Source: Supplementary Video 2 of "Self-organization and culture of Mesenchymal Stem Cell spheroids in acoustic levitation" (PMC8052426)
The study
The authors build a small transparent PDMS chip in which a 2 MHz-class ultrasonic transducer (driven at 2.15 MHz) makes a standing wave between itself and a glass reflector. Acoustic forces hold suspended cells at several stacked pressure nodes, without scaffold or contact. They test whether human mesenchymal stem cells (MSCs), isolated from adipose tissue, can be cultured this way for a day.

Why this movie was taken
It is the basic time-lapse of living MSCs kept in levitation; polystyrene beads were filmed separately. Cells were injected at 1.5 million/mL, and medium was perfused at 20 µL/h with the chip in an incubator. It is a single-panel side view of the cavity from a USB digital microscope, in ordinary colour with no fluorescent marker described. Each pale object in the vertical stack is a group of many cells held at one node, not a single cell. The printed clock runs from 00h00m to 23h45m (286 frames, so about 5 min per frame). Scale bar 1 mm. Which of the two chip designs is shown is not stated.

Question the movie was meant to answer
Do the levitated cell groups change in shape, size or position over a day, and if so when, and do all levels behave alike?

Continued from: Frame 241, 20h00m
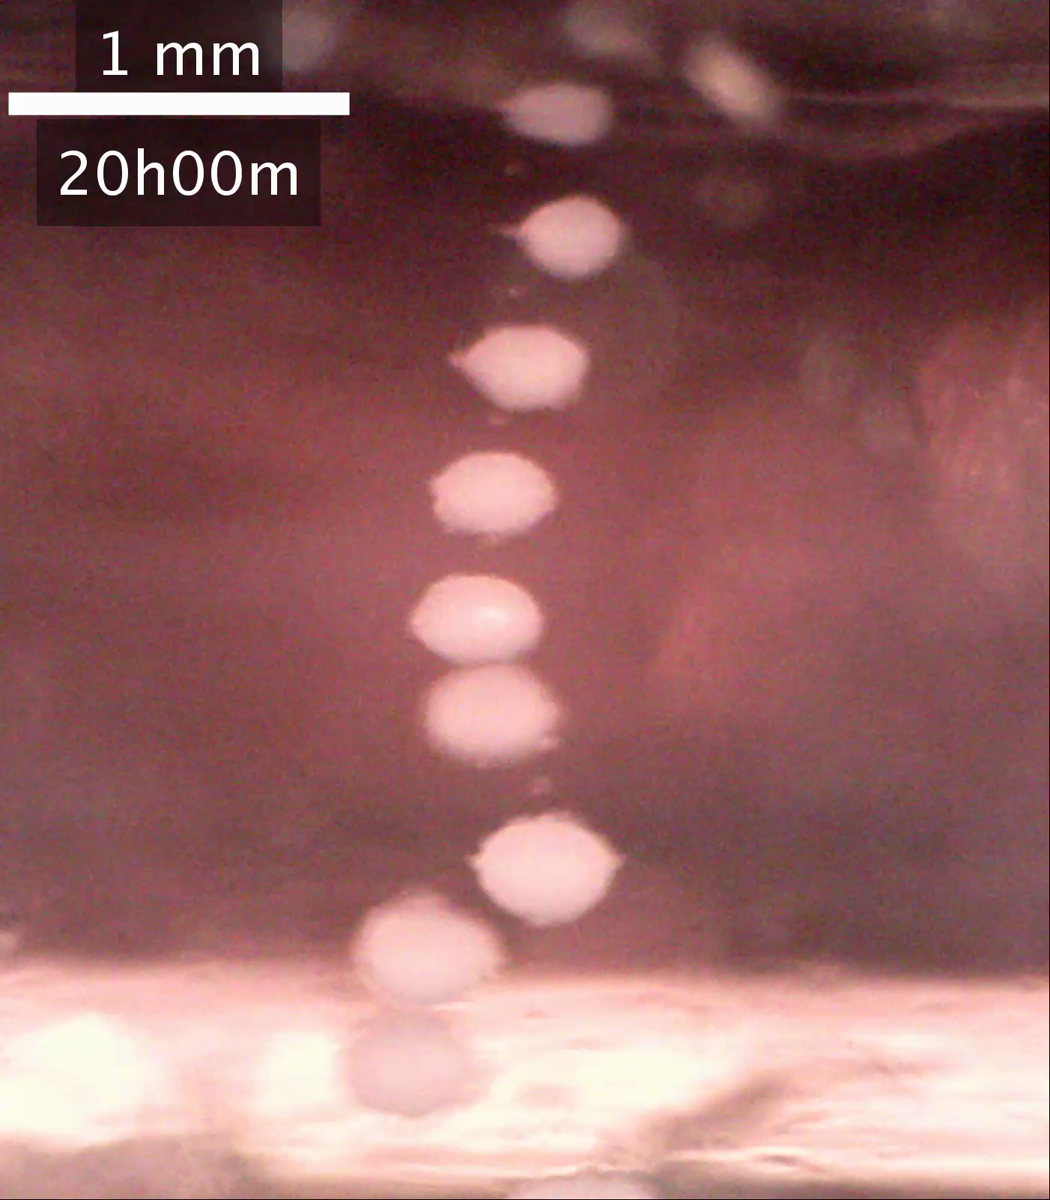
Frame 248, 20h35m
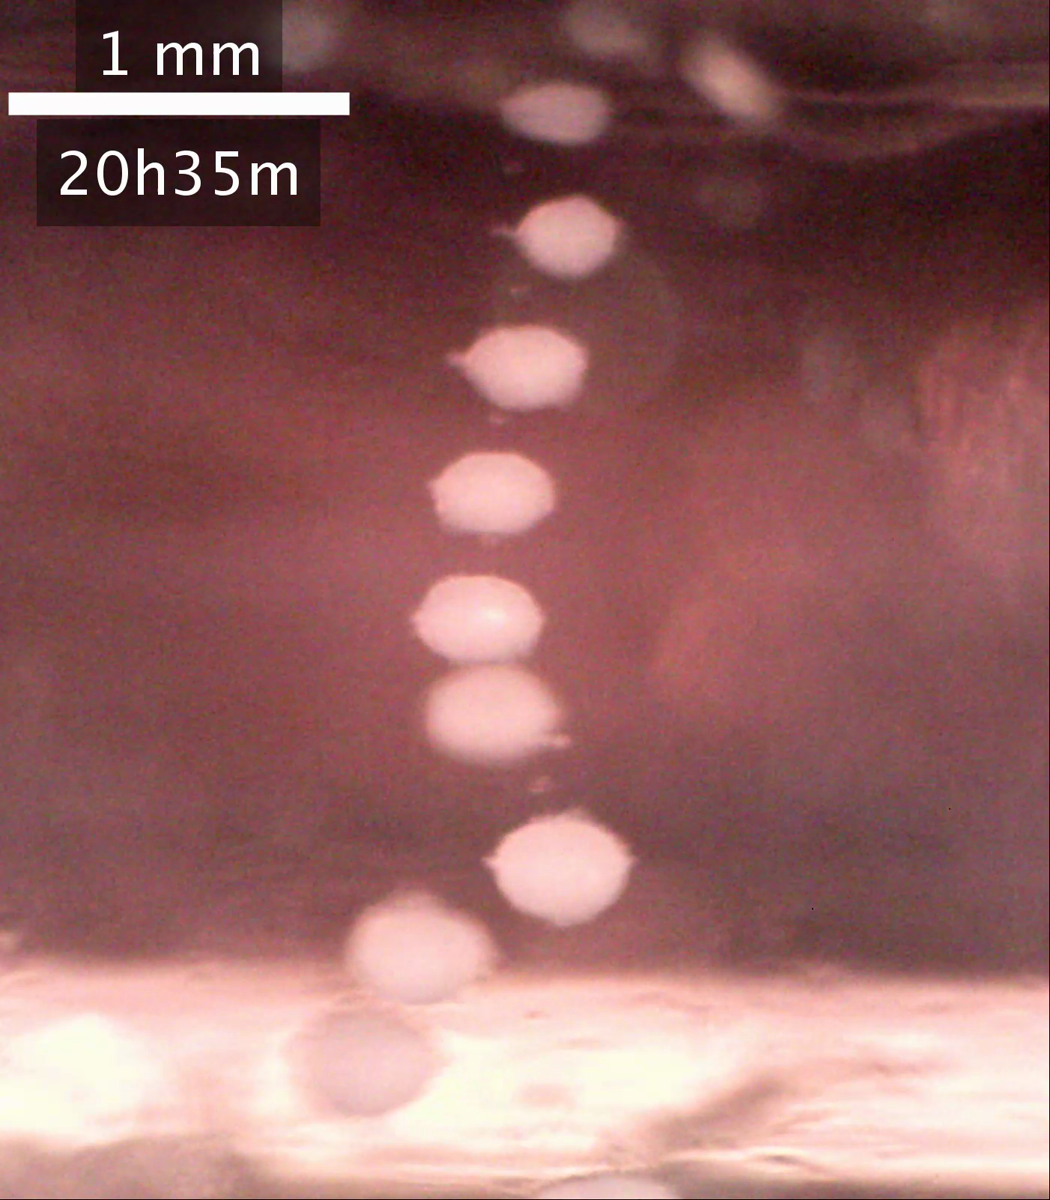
The lowest fully visible MSC aggregate is now the one on the move. After holding still until about 20h10m, the ninth slides steadily sideways by about 0.14 mm. The seventh goes the opposite way by about 0.04 mm, mainly between 20h10m and 20h20m, then stops, so its slip at 20h00m continued as a smaller step. Heights hardly change and the levels above stay put, fitting firm axial trapping, weak radial trapping and probably local flow or shifting lateral traps near the bottom. The ninth keeps its width near 0.5 mm, so it moves as one intact body.

The sixth's new bump lengthens into a thin strand of about 0.05 mm by roughly 20h25m, without the body moving. A slight turn could still expose it, but trailing cells or matrix, possibly with captured debris, now seem as likely as rotation alone.

On the second and third, the shoulders behind the rim tips smooth off, leaving thin stalks. Cohesive tension is probably still rounding the bodies while strands lag behind, though overall proportions barely change.

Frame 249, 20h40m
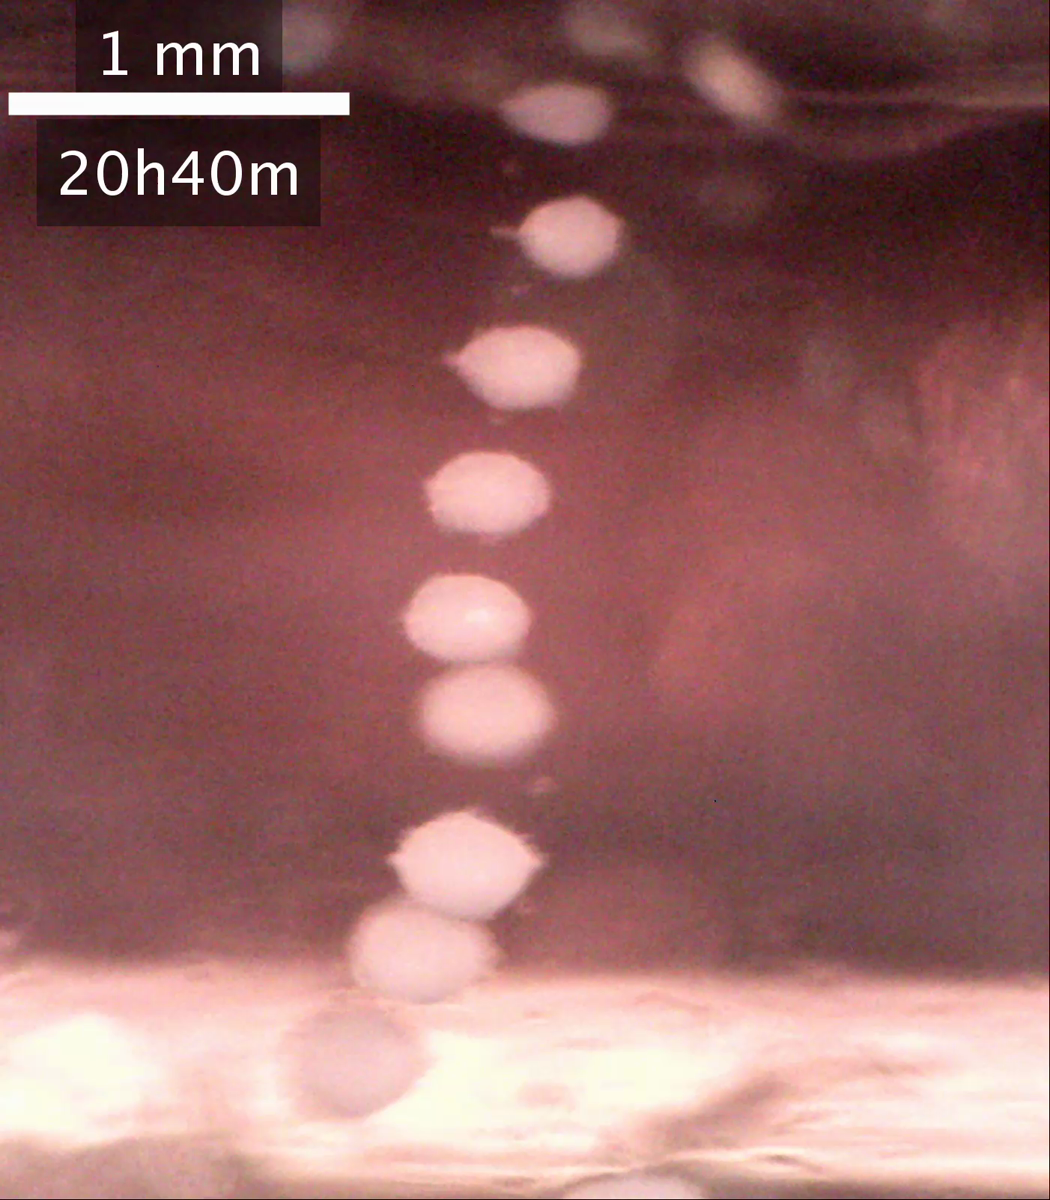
The seventh MSC aggregate swings back over the eighth, moving about 0.27 mm in five minutes and more than undoing its 20h00m slip and later step. This reversal argues against steady one-way flow; a switch between shallow lateral traps, or changing local streaming, is likelier. Its height changes by only about 0.01 mm, so the axial trap still holds. The body stays intact, but its top is more peaked and small points have appeared along its shoulders, so it has probably turned.

The third to sixth shift the same way by only about 0.01–0.04 mm, the fifth most, while the eighth stays put. The ninth keeps sliding in that direction, by about 0.035 mm, and is now well to the side of the stack. The seventh's sharp edge now overlaps the softer eighth, consistent with different depths rather than fusion.

The sixth loses its thin strand with little change in its body. The strand appeared as the seventh slipped away at 20h00m and goes as the seventh returns, so a small turn of the sixth in the same local disturbance is likelier than detachment or retraction, though neither is excluded. Rounding makes no clear progress.

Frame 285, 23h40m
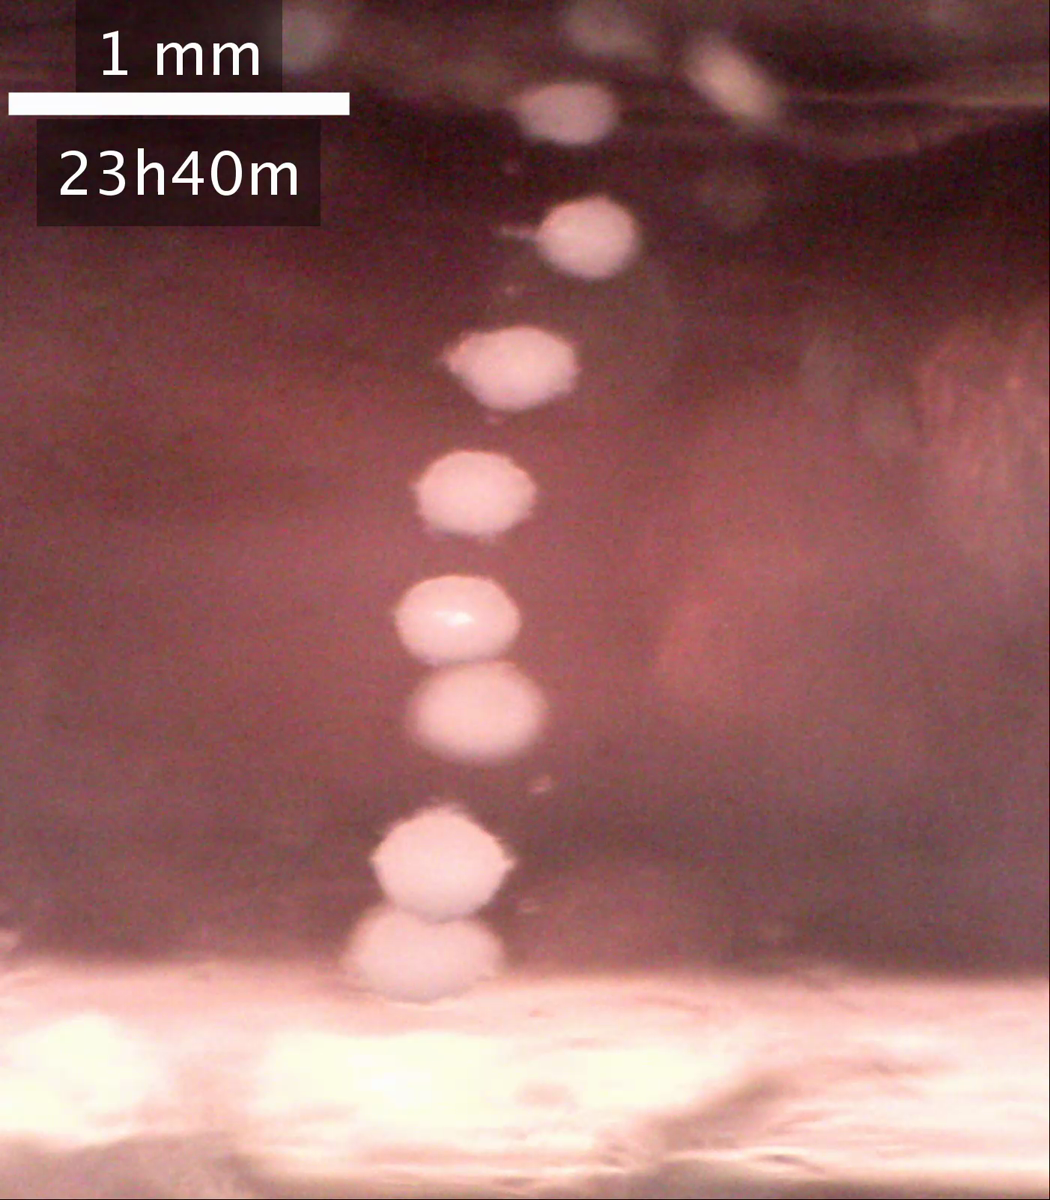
The ninth MSC aggregate is lost from the stack within the first five minutes, absent by 20h45m, which leaves eight held levels in full view. It had been sliding sideways since about 20h10m, so it probably crossed the edge of its weak radial trap and was carried off or sank. No fragments or neighbour's growth suggest break-up or fusion, but its exit was not captured. The partly seen tenth below keeps sliding the opposite way by about 0.3 mm and is gone by 22h35m. Its independent path argues against it being the ninth's reflection, and two losses suggest that lateral holding fails first at the bottom.

The other levels hold their heights for three hours and are nearly stable in shape. The seventh still rounds up: it narrows from about 0.44 to 0.41 mm and thickens slightly, reaching roughly 1.2 times wider than thick, like the second. Cohesive tension fits this, though turning could contribute. The fourth to sixth stay flatter, so the levels end in similar but not identical states, none clearly a sphere.

The second drifts about 0.05 mm, mostly after 22h10m, while its strand's far tip stays nearly fixed and the strand lengthens, probably stretched cells or matrix. The seventh drifts about 0.07 mm the other way.

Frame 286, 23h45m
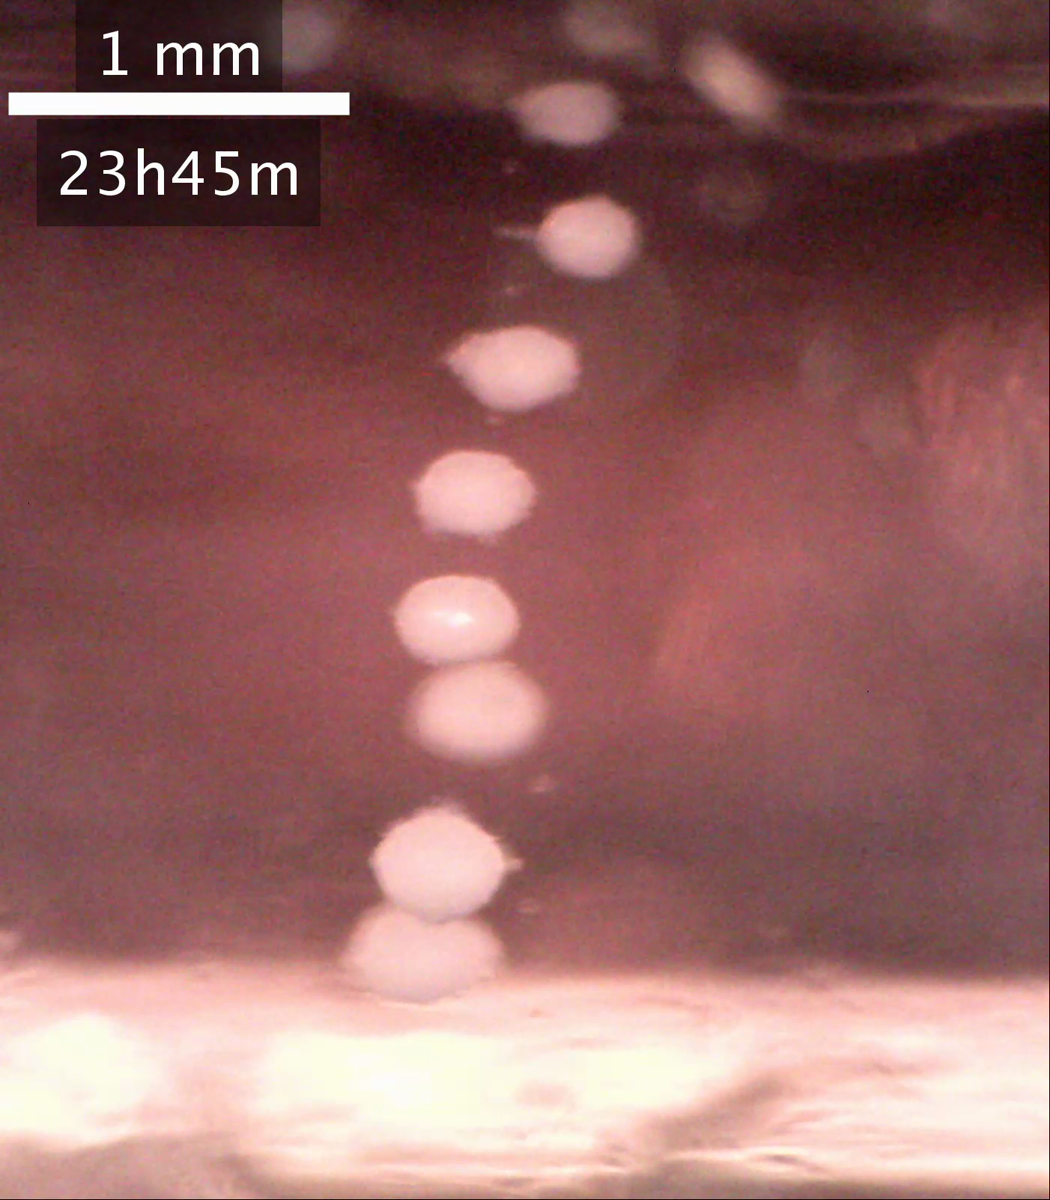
The eight remaining MSC aggregates end the day held at their nodes and nearly unchanged over these last five minutes: widths, thicknesses and positions agree within about 0.01 mm. The only hint of movement is at the seventh, where one rim tip stands out more clearly on a thin stalk; a slight turn would explain it better than new outgrowth. The second keeps its strand.

This stillness supports a slow end state in which cohesive cell tension probably nearly balances resistance from packed cells and axial trapping. The fourth has gone from about 1.0 mm wide at 00h45m to about 0.36 mm, and is now roughly 1.4 times wider than thick, against about 1.2 for the second and seventh. The levels therefore shared an early, fast contraction, then rounded at their own pace. Active contraction fits this course best, but without a marker or inhibitor, neither actomyosin's role nor cell viability is shown.

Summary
Sound holds suspended MSCs at stacked pressure nodes: axial radiation force fixes their height, while a weaker radial force gathers them without a surface to grip. Nine flat layers were fully visible at 00h00m, 0.8–1.3 mm wide, with the margin of a tenth below. They drew in slowly at first, then faster from about 01h30m, contracting almost together until about 02h30m. After a pause until about 05h00m, a slower contraction resumed and became rounding, as width turned into thickness through about 16h00m. Cadherin-linked cells pulling with actomyosin would explain the delayed acceleration, thickening and smoothing, although neither molecule is seen.

Later, shape neared balance while weak radial holding let intact aggregates turn and drift. The sixth flipped at about 11h50m; the fifth jumped about 0.26 mm at 17h25m; the seventh slipped at 20h00m and swung back at 20h40m. The ninth slid off to one side and was gone by 20h45m; the tenth slid the other way and was gone by 22h35m. Eight compact aggregates remained at 23h45m. The fourth had gone from about 1.1 mm wide and about eight times wider than thick to 0.36 mm and 1.4 times.

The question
Yes: the groups change shape, size and position, and the movie answers this clearly for the side view. Frames from 00h00m to 04h00m show the main shrinkage, from sheets to blunt lenses; those to 16h00m show rounding, and 20h00m to 23h45m near-stability. Levels share this sequence but not its details: the second and seventh end rounder than the top layer, and none is clearly a sphere. Position changes mostly late and sideways, level by level, and two aggregates are lost from the bottom. The study's polystyrene beads, filmed levitating for 93 hours, stay as broad, flat layers, so levitation alone need not make layers collapse. Its other MSC run also collapses into thick lenses, but mainly between about 05h00m and 08h00m, so the timing is not fixed. Active contraction therefore fits best. Changes in the sound field, cell loss and viability cannot be judged here, and one view leaves depth and true volume uncertain. Elsewhere, MSCs levitated at 1.6 MHz form spheroids with strong F-actin and E-cadherin staining within about half a day (PMC10197840).

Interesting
The aggregates lose more volume than packing readily explains. Treated as a round disc, the fourth falls to roughly a fifth of its starting apparent volume, most of it by 02h30m; later rounding nearly conserves volume. Loose initial packing, cell loss or cell shrinkage could contribute; a tilted view may exaggerate early thickness. The shrinkage is clear, its size uncertain. Two-view imaging, nuclear counts and viability dyes would test this.

Contraction pauses between about 02h30m and 05h00m, then restarts at differing times. Cells may be strengthening cadherin contacts before further compaction. I am confident of the pause but not its cause. The medium's tint also shifts steadily over roughly the first five hours, as a pH indicator would if the medium were acidifying, although camera colour balance could do the same. Blebbistatin, cadherin-blocking antibody and fixed-cell controls under identical sound, with pH logged, would separate cell tension from trapping and medium change.

Thin strands persist on rounding aggregates. The second's far tip stays almost fixed from 16h00m while its body drifts away and the strand grows from about 0.07 to 0.14 mm, suggesting stretched cells or matrix held by the sound field or an unseen attachment. The strand is clear, its composition unknown. Actin, collagen and fibronectin staining, plus briefly releasing the sound, would help.

